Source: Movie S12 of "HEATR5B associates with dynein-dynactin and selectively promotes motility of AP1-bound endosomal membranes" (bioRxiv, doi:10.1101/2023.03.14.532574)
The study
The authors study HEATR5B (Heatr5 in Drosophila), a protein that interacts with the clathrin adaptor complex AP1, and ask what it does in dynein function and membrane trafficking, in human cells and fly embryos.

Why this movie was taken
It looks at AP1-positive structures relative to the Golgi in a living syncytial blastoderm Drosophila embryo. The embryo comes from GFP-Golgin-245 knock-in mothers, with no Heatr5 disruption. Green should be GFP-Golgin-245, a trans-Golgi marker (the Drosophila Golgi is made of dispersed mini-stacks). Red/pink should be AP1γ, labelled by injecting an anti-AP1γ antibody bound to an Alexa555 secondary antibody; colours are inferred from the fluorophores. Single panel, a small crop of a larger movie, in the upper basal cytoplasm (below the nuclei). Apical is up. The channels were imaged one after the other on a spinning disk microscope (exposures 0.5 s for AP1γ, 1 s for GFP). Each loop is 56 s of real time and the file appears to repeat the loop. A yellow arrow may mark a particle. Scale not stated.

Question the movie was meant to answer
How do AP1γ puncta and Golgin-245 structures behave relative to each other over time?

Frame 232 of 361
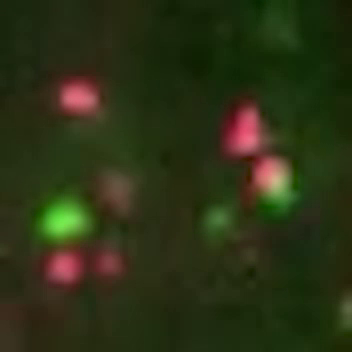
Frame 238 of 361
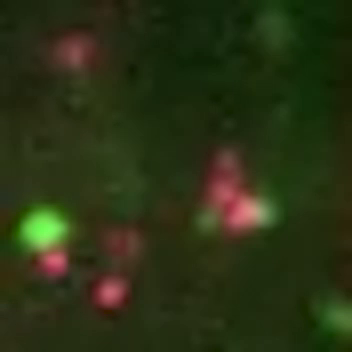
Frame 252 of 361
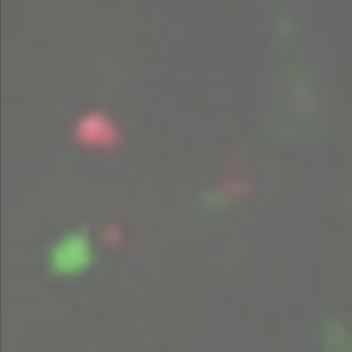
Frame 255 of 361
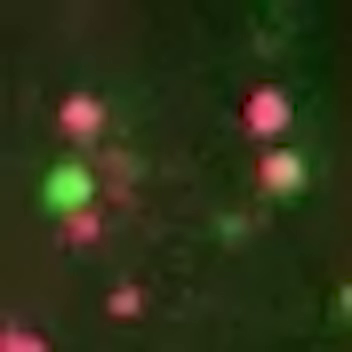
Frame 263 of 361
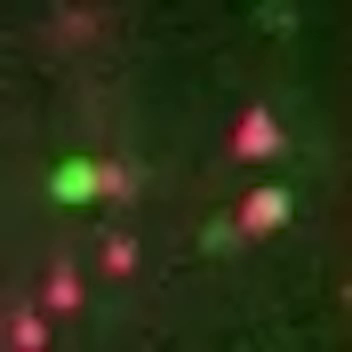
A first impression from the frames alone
A chain of Golgin-245 spans from the arriving pair to a persistent faint apical Golgi. Seen: a faint Golgin-245 patch stays near the apical border through the loop. At 247 the double-labelled pair runs toward it. At 251 a beaded Golgin-245 chain, longer than the strong Golgi is wide, extends from that patch to a faint AP1γ-containing spot near the pair's expected position. The same final image recurs in later loops (287, 323) but is not independent. Inference: the pair may have reached another stack and formed a tubular or string-like connection, or its membrane may have been stretched by motors. This would be notable in an embryo whose Golgi is dispersed. Several separate mini-stacks entering focus fit equally well.

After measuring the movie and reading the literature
Apparent Golgi chain is probably separate bodies aligned
In one event in a living fly embryo, a faint string of Golgi label that seems to join a moving Golgi–AP1 pair to another Golgi body is really there for four time points, but it starts ahead of the pair with a gap, so it is more likely separate bodies lining up than a membrane pulled out by the pair.

First, the limits: this is one event in one embryo. Continuity (photobleaching) and focal position (z-stack) cannot be tested on these files, so the cause stays inferred.

The Drosophila embryo has scattered Golgi mini-stacks. At the end of Movie S12 the first reader saw a string of the trans-Golgi marker Golgin-245 between a faint apical patch and a Golgi–AP1 pair running towards it, and asked whether it was a bridge or stretched membrane.

What is seen: green in the gap rises to 13, 23, 35 and 26 over frames 248-251 while control boxes do not change. The string spans about 117 px against 37-39 px for the strong Golgi. The faint AP1 spot continues the pair's path. Frame 252 is a fade; later loops are copies.

The order of events speaks against membrane pulled out of the pair. At 249 a bead already sits at row 63 while the pair's green is at row 166, with a dip of 0.32-0.40 between them whatever bleed correction is used. The bead then stays while the pair climbs. Yet the dip is not dark, and by 251 it has partly filled (0.56-0.62), so a tether formed on contact is not ruled out.

Two measurements went against my first account of blur. The chain is no wider than ordinary isolated dim Golgi bodies, and the pair's red falls nearly threefold in one step while its green hardly changes, which simple defocus does not predict. What still suggests blur is the sequel in the uncropped Movie S10: a flame-shaped smear that becomes a patch 16-18 px across, wider than 95% of isolated dim bodies, and later fades. Dim elongated Golgin-245 signal also arises without AP1: 3 of 5 repeat-detected events in S10 never touched it. Fixed controls have about 30 puncta in this region, so alignment is unsurprising. I favour separate bodies lining up, at about 60%; docking of the pair at a second stack about 20%; a bridge about 10%.

The paper reports the pair's bidirectional co-transport and AP1 meeting Golgi edges (Fig 7A, S13B); the passages and figures read show no chain. Tubules between Golgi units are known in mammalian cells, while gathered stacks in mutant fly photoreceptors were mostly unconnected. Nothing new is established from S12.

A single by-product in S10 (frames 401-419), a sharp Golgin-245 neck with an AP1-positive tip that later thins, is a better candidate for a Golgi extension, but it too is untested.

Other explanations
1. Docking or partial merging of the pair with a second Golgi body, no tubule: about 20%. For: red spot inside the patch at S10 163-165 and again 177-179; the red-only drop could reflect AP1 change. Against: single plane; contact and overlap cannot be told apart.

2. Membrane bridge formed or stretched at arrival: about 10%. For: non-empty gap, gap filling by 251, thin tail afterwards. Against: bead present ahead of the pair with a dip, independent bead motion, no stretch of the pair seen first. A tether already present and too dim to see is not excluded.

3. Time-lag, splice or fade artefact: about 2%. 252 is a fade; 248-251 are distinct images, and odd ones match S10 closely (scores 1.87-1.88 of 2). The pair moves 10-20 px per frame, so channel delay cannot place green about 100 px ahead.

4. AP1 bleed into green: about 1%; the lead bead has almost no red and correction does not matter.

5. Compression blocks may shape the fine beading; they do not create the signal. The remaining probability is unassigned.

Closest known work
Nearest opened: PMC11130159 (Harada 2024, passages): mammalian Golgi units move, deform and are connected directly or by giantin-positive tubules. Same idea as the first reader's inference; differs in organism, marker, resolution and proof. Left as new from S12: nothing established.

PMC10690479 (EMBO J version of the source; opened, passages): same movies and co-transport; no chain in passages read.

PMC11408282 (fly photoreceptors, COPI-SNARE loss; opened, passages): most cisternae of gathered stacks not connected; mutant, fixed tissue.

PMC7202783 (sea urchin; opened, passages): recycling endosomes sit on the trans side of Golgi stacks, and cites the same in Drosophila; no inter-stack chain.

PMC5665954 (RAB6 carrier fission; search result only, not opened).

Searches returned no live Golgin-245 chains in the fly blastoderm; they cover open titles and abstracts only.

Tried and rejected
Width as evidence of defocus: rejected for the chain itself after the control in a check (chain widths fall within isolated dim bodies); kept only for the later broad patch.

Summed green in a fixed S10 box: about 10,400 at 153-155, 7,000-9,400 to 165; the box clips the pair and material crosses it, so it cannot tell a defocused pair from another body.

Automatic elongated-object search: 51 groups, merging bright neighbours and on-screen text; replaced by the dim-event scan of a check, which splits events by grid cell and so is only a rough count.

Path minimum for the S10 neck is dominated by the tip; row profiles avoid this but have no matched control.

S10 285-311 at x 360 looked like a second chain; it is a diffuse column of changing clumps.

Physical scale was estimated by eye.

